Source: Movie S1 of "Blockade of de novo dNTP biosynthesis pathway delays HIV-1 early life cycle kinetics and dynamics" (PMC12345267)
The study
The authors use inhibitors of ribonucleotide reductase (RNR), an enzyme cells need to make dNTPs de novo, and test whether the dNTP supply of the host cell affects HIV-1 reverse transcription and the integrity of the viral capsid core.

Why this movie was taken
It is the control without RNR inhibitor. Live CHOpgsA-745 (hamster) cells were exposed to VSV-G pseudotyped HIV-1 carrying two labels. iGFP (green) is a fluid phase marker, present inside the viral core and in the virion fluid around it. mRuby3-Integrase (red) marks the viral complex. Blue in the merge is presumably the NucSpot650 nuclear dye. Left: iGFP alone (top) and mRuby3-IN alone (bottom); right: larger merge. Virus was added with NH4Cl, which was washed out before filming. Wide-field, deconvolved z-projections, stated interval 3 min; printed clock 0:00 to 122:09 (read as min:s). Scale bars 5 µm. The file may repeat or interpolate frames.

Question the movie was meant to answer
In untreated cells, how do the green and red signals of individual viral particles behave over about 2 h, and when does any change occur?

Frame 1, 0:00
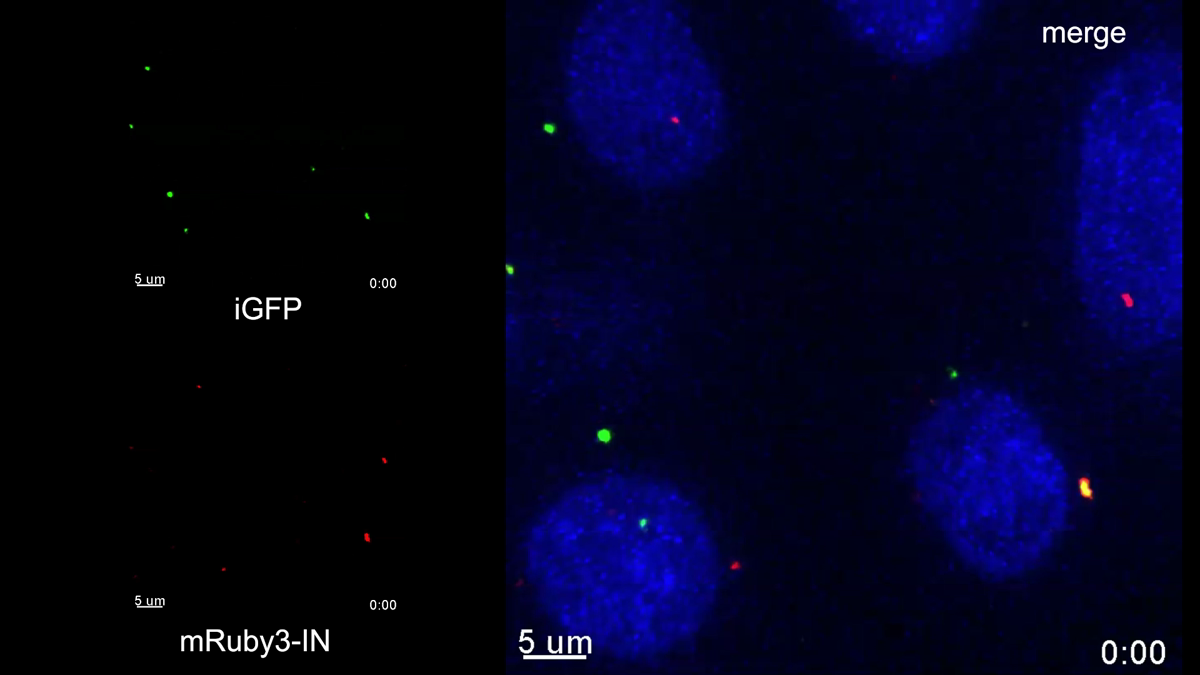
The system is HIV-1 entering hamster cells, which lack normal glycosaminoglycans, a background that reduces nonspecific virion sticking. VSV-G normally takes virions into endosomes, where acid triggers fusion. NH4Cl blocks acidification, so washing it out should release a roughly synchronized wave of fusion. Fusion delivers the capsid core, a protein shell enclosing the RNA genome, reverse transcriptase and integrase, and host dNTPs entering through capsid pores feed DNA synthesis. In other work, progress of reverse transcription has been linked to loss of core integrity.

The labels separate these steps. Fusion should release the iGFP outside the core, leaving a dimmer signal; a breach large enough for GFP to escape should release the rest, while mRuby3-IN persists on the complex. This untreated control gives the timing with a normal dNTP supply.

At 0:00, one bright particle beside the lower-right nucleus carries both labels, so it still holds iGFP and is the clearest one to follow. Its elongated shape could mean two adjacent virions. Several others show only iGFP, probably lacking detectable mRuby3-IN, and a few show only mRuby3-IN, having lost iGFP already or never packaged enough. Spots over nuclei need not be inside them, because this is a z-projection. One frame cannot show whether the double-labelled particle has fused.

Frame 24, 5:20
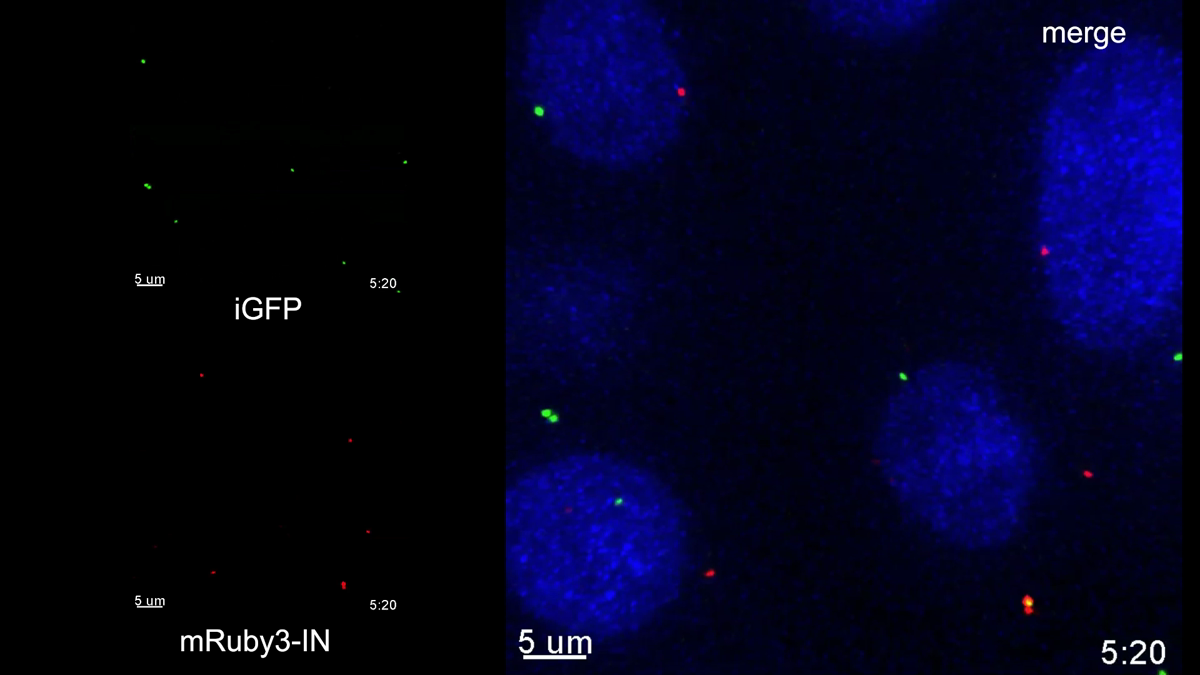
The double-labelled particle has probably lost most of its iGFP in this first sampling step, as fusion would predict. The scene holds until at least 3:54, then jumps, so the paths between are unseen. All nuclei shift together, which is drift, but several particles also move relative to their nuclei.

If it is the same object, it has travelled about 10 µm to below its nucleus, a distance motor-driven endosomes or complexes can readily cover in minutes. Its iGFP has fallen by roughly 70%, probably more because it was saturated at 0:00, while its mRuby3-IN falls only by about a quarter. It now shows two lobes, supporting adjacent virions: at 0:00 iGFP filled the whole elongated shape, whereas now one lobe retains it and the other carries mainly mRuby3-IN. In other work, fusion releases most iGFP and a sealed core keeps the rest, while a single complete release has been attributed to defective cores (PMC5977268). The empty lobe could be such a core, though exchange of particles or focus remains possible.

A mRuby3-IN-only spot now lies near the original site. It could be a separated complex or a newcomer. The large iGFP-only spot now appears as two, suggesting it was a pair.

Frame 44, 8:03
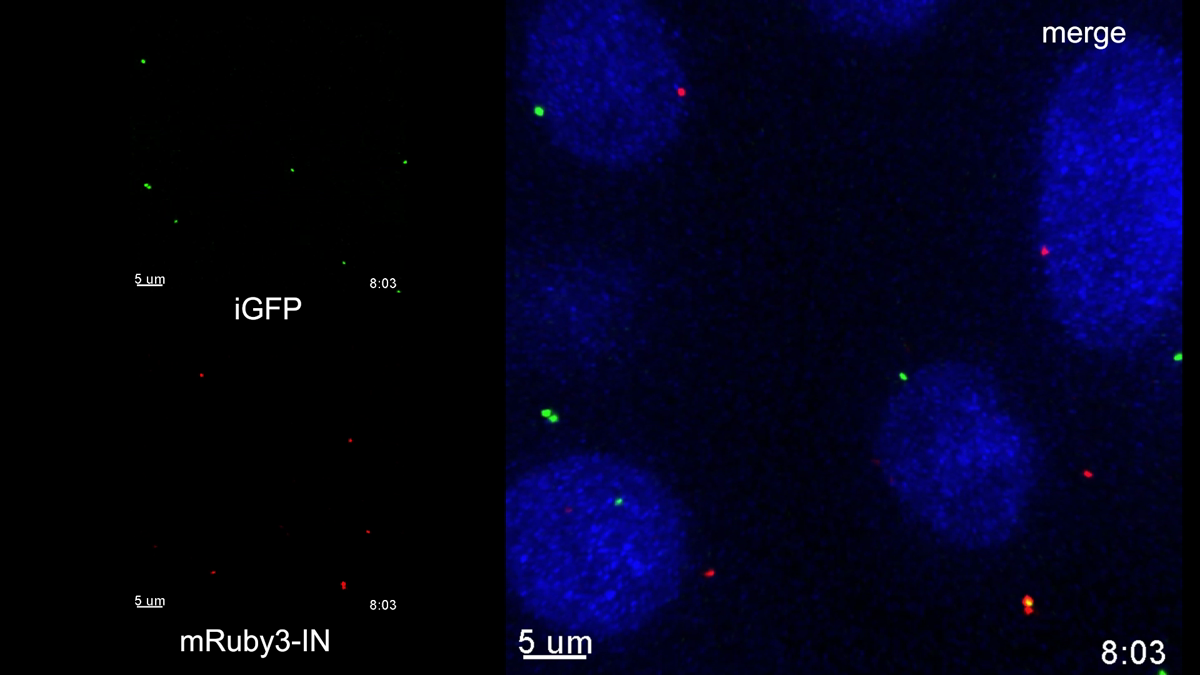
No new biological step is visible between 5:20 and 8:03. The double-labelled pair below its nucleus keeps the same two lobes: one still holds iGFP with mRuby3-IN, while the other carries mainly mRuby3-IN. No further loss of iGFP can be claimed, and the iGFP-only and mRuby3-IN-only particles also keep their places and labels.

This stillness probably does not mean that the virions have stopped moving or are held in place. Even the fine chromatin texture of every nucleus stays essentially the same, although the clock advances, so these frames most likely repeat or blend one recorded time point, much as the opening scene did. The interval therefore cannot show whether the remaining iGFP is stable, as it would be inside an unfused virion or, after fusion, an intact core. The next real time point is needed to tell whether the dimming seen at 5:20 was a lasting release or a change in focus.

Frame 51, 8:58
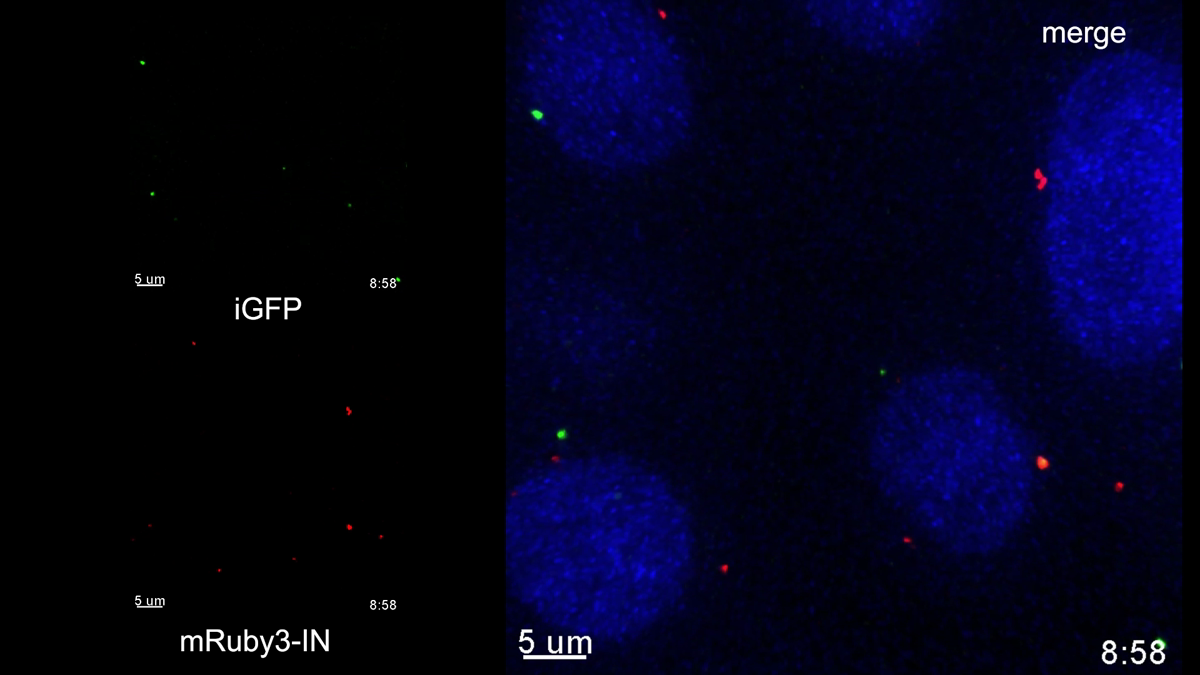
Several iGFP-only virions probably lose much of their iGFP in one sampling step, as expected if the NH4Cl washout has released a wave of endosomal fusion. The iGFP-only particle over the lower-left nucleus nearly vanishes in place, and the one beside the lower-right nucleus falls to about a third. One at the right edge disappears too, possibly by leaving the field. Two others, by the upper-left nucleus and at the lower-right edge, stay bright, so bleaching alone is unlikely, though local focus could contribute. The iGFP-only pair now appears as one spot: one virion may have released its iGFP, moved off or overlapped its partner.

The best double-labelled candidate now lies at the side of the lower-right nucleus, about 11 µm away, as a single spot. Its iGFP is about a third lower than at 8:03 and its mRuby3-IN about a quarter lower. Losing both together fits one lobe moving off, or focus, at least as well as another release. The larger fall came before 5:20. Its path is unseen, so identity is uncertain.

Beside the large right nucleus, mRuby3-IN now forms a lobed cluster without visible iGFP, either grouped complexes or one complex moving during z-stack acquisition.

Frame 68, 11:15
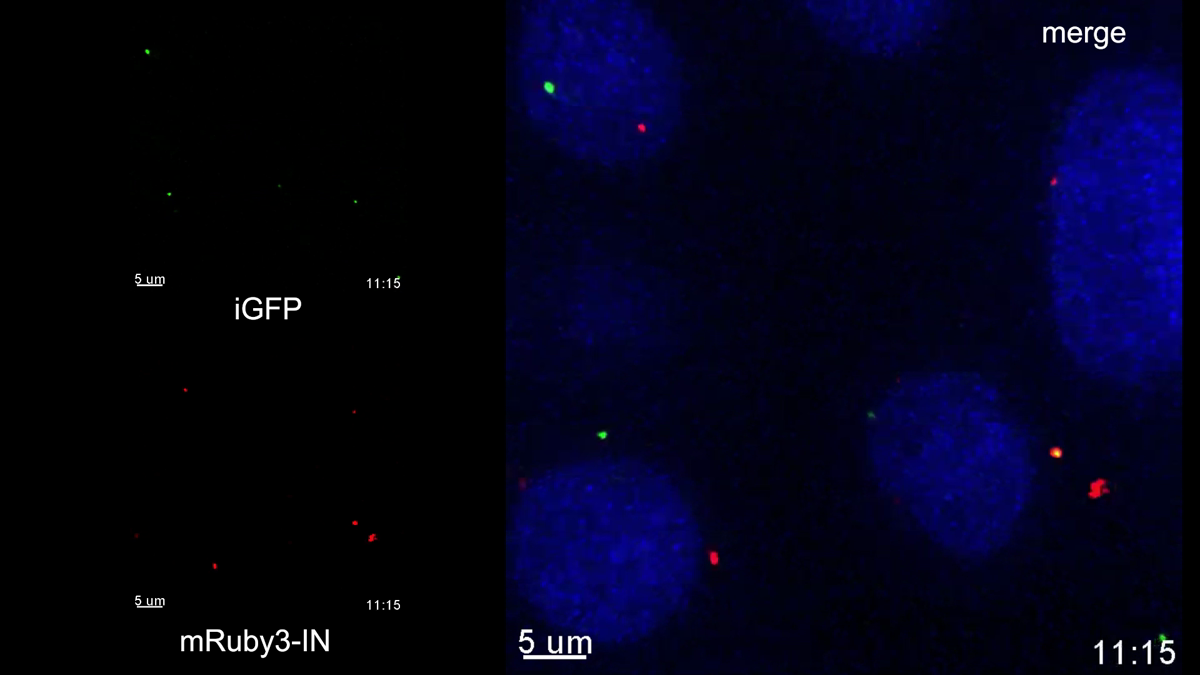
The double-labelled complex still holds iGFP, so its core has probably not opened if fusion has already occurred. The scene repeats until at least 10:47. At the next time point, 11:15, this complex lies about 1 µm farther from the lower-right nucleus, with iGFP no weaker than at 8:58. That argues against continuing leakage, and fits either an intact core after fusion or an unfused virion.

The mRuby3-IN complexes remain mobile. The lobed cluster beside the large nucleus is replaced by one small spot, while a previously compact spot near the double-labelled complex now looks lobed. This favours movement during z-stack acquisition over stable grouping, although separation and merging remain possible. Another complex now overlies the upper-left nucleus, roughly 9 µm from its likely previous position; it probably lies above or below the nucleus, since nuclear import usually takes longer.

Two iGFP-only particles move 2–3 µm yet stay bright, so not every virion has released its fluid marker.

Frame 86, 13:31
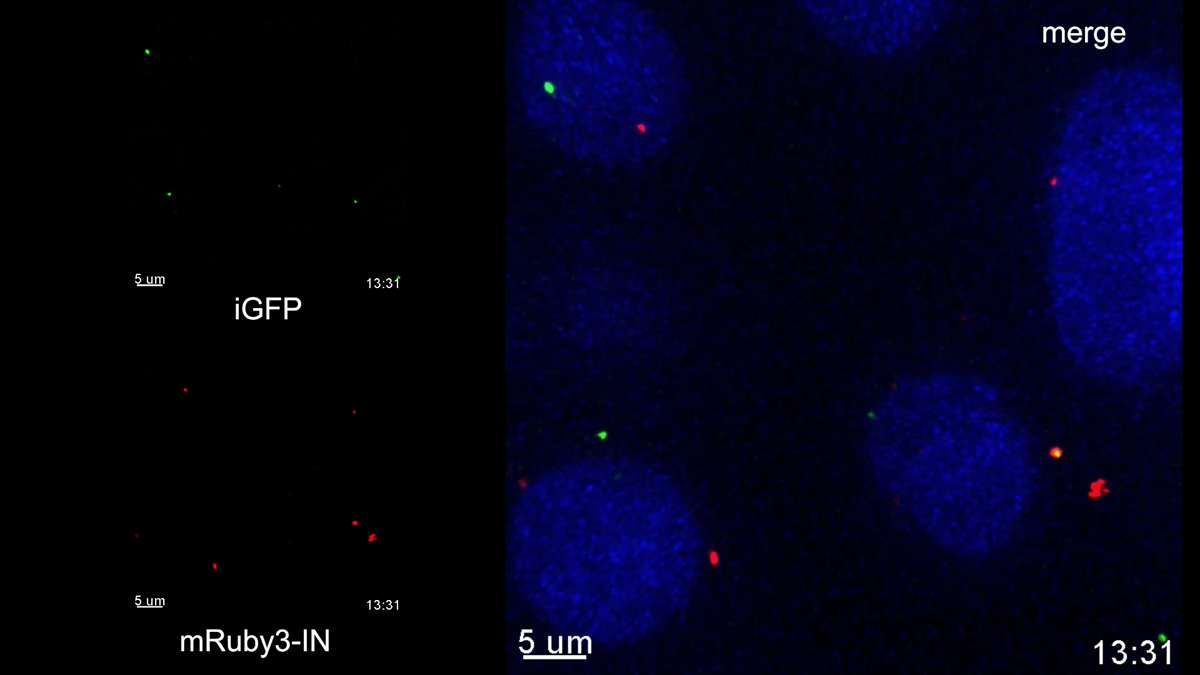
The viral complexes show no new step between 11:15 and 13:31. The double-labelled complex beside the lower-right nucleus keeps both its iGFP and its mRuby3-IN, and every other particle keeps its place and labels. Even the lobed mRuby3-IN complex next to it holds exactly the same outline, which would be surprising for something that probably moved while its z-stack was being acquired. One recorded time point is therefore most likely being repeated; the nuclei become grainier, but this looks like image encoding rather than chromatin change.

The interval thus adds no evidence that the double-labelled core is staying closed, that the lobed complex is a stable cluster, or that the iGFP-only virions remain unfused. The mRuby3-IN spot over the upper-left nucleus likewise gains no support for being inside it. The next real time point must show whether the double-labelled complex still holds iGFP.

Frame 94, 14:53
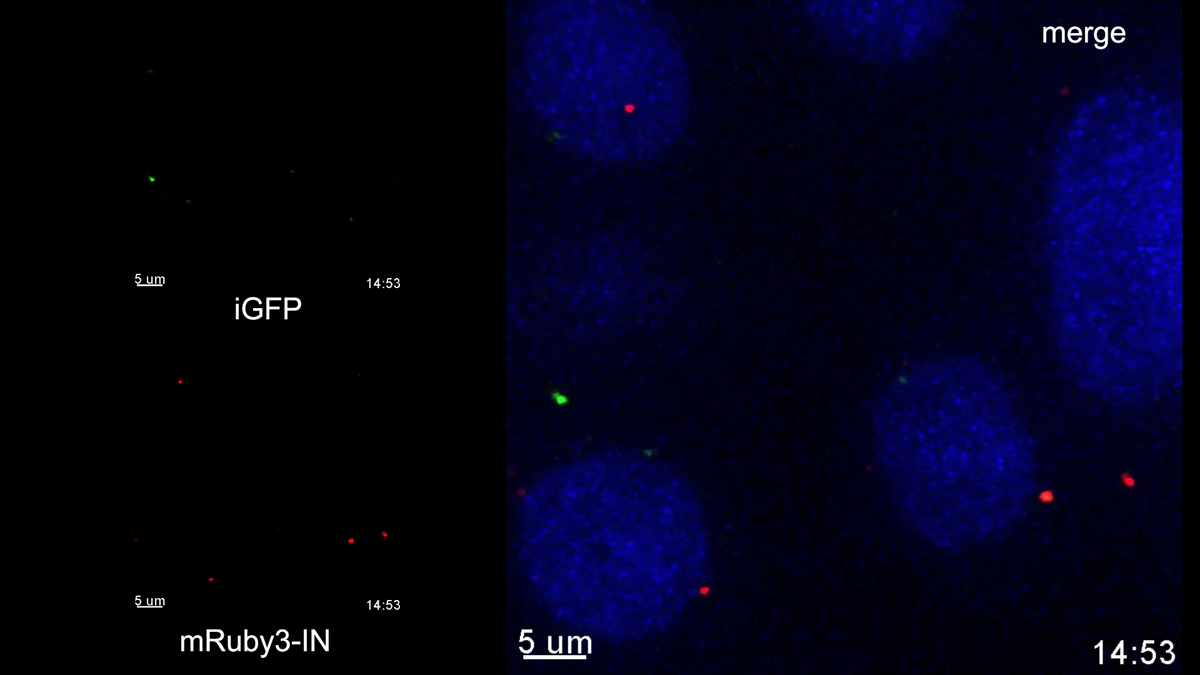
The iGFP-only virion at the upper-left nucleus is a candidate for a fusion event. Its bright signal is gone, and a faint iGFP spot lies about 4 µm away at the nuclear rim, as expected if fusion released the fluid outside the core and some iGFP stayed inside. However, the path is unseen. The bright iGFP-only spot near the lower-left nucleus is now about 4 µm from its earlier place and nearly twice as bright, while a faint iGFP spot has appeared on the other side of that place. A virion cannot gain iGFP, so particles are changing focus or exchanging places, and one such disappearance is weak evidence of release. General bleaching is unlikely.

The double-labelled complex has slipped roughly 4 µm along the lower-right nucleus and now sits close to its edge. Its iGFP still coincides with mRuby3-IN but is less than half as strong, although mRuby3-IN is not weaker, which softens the earlier argument against leakage. Enough remains that complete loss of core contents is not supported; partial release, late fusion or focus could explain the dimming.

The neighbouring lobed mRuby3-IN complex is compact again, having moved about 2–3 µm, favouring motion during acquisition over a stable cluster. The lower-right-edge iGFP particle has disappeared, possibly by leaving the field.

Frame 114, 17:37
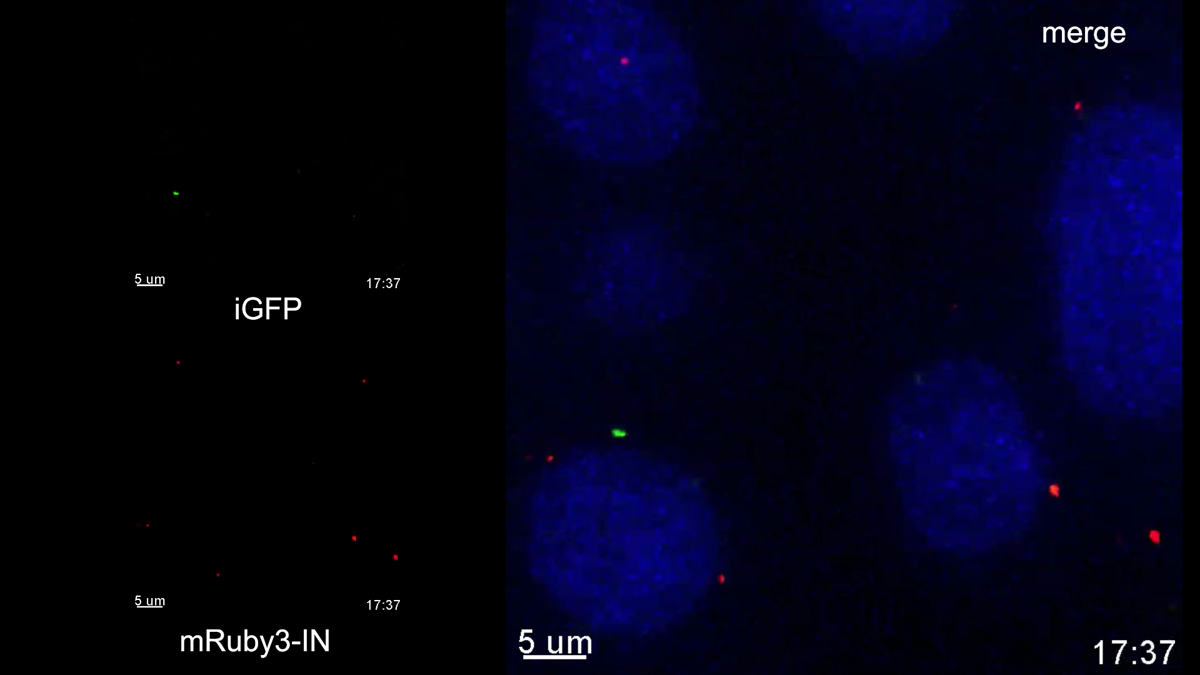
The double-labelled complex still holds iGFP and probably has not released more in this step. The scene repeats until at least 17:09; at 17:37 the complex sits at the same edge of the lower-right nucleus once drift is allowed for. Its iGFP is slightly dimmer, but its mRuby3-IN is dimmer by about the same fraction, roughly a quarter. A breach in the core would empty iGFP and leave integrase, so joint dimming fits focus better than leakage. The iGFP-only view looks fainter still at this moment, which is probably image encoding.

Focus matters here: mRuby3-IN beside the large nucleus brightens without moving relative to it, and a blurred nucleus becomes sharper. The faint iGFP spot at the upper-left nucleus is no longer visible and other weak iGFP spots fade, so these losses cannot be called core opening.

The bright iGFP-only particle moves roughly 4–5 µm to the lower-left nucleus and stays bright, probably an unfused virion in a moving endosome. The mRuby3-IN complex over the upper-left nucleus shifts about 4 µm, favouring cytoplasm above or below it over chromatin attachment.

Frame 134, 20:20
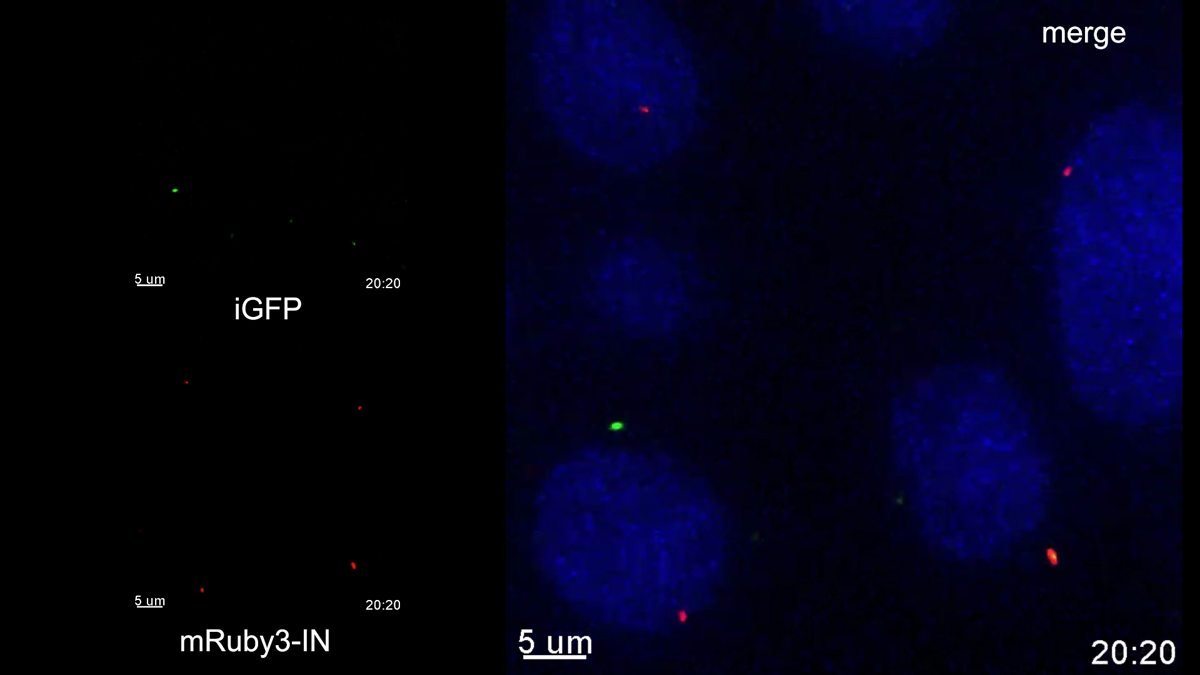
The double-labelled complex probably still holds some iGFP, because its iGFP is about twice as strong at 20:20 as at 17:37 and still coincides with mRuby3-IN, which is also brighter. The scene repeats until at least 19:53. In the next time point, the best match lies about 5 µm farther along, just below the lower-right nucleus. Escaped GFP would not refill a core, so focus is the likelier cause of the weaker signal at 17:37. The neighbouring mRuby3-IN complex has disappeared, by leaving the field, defocusing or overlapping this one, so identity is not certain.

The other complexes keep moving. The one over the upper-left nucleus shifts about 4 µm, again too far for likely chromatin attachment. Others move 4–5 µm along the lower-left nucleus and to the large nucleus's edge, which could be motor-driven transport; perinuclear contact does not show import. The bright iGFP-only particle barely moves and keeps its iGFP, so it is probably still unfused.

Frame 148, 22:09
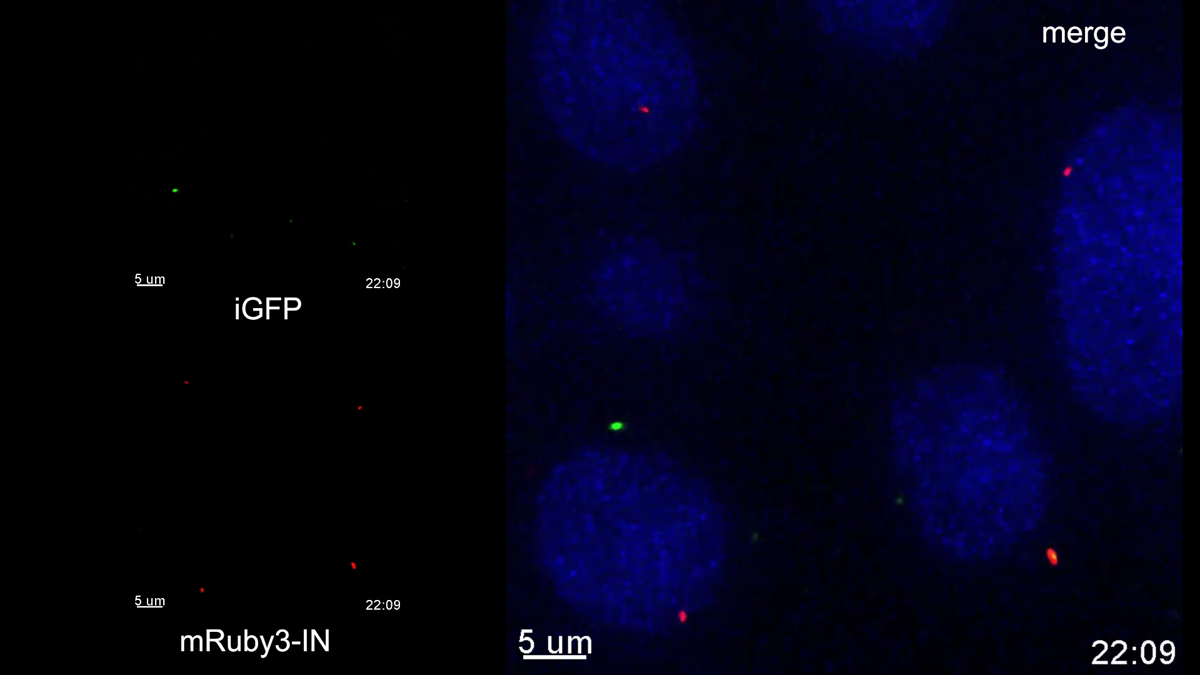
The viral complexes show no new step between 20:20 and 22:09. The double-labelled complex below the lower-right nucleus keeps its mRuby3-IN and coincident iGFP, the bright iGFP-only particle stays just outside the lower-left nucleus, and each mRuby3-IN-only complex holds its place. Complexes that had been shifting 4–5 µm per sampling step would be unlikely to all halt together, and the chromatin pattern is also unchanged, so this is most likely the 20:20 time point repeated.

The double-labelled complex therefore still has only one real measurement supporting recovery of its iGFP from the 17:37 dimming, and its core cannot be said to have stayed closed for these two minutes. Likewise, the mRuby3-IN complex at the large nucleus's edge cannot be called docked there. The faint iGFP spots beside the two lower nuclei look slightly clearer, but without any movement this is probably image encoding rather than a gain of iGFP.

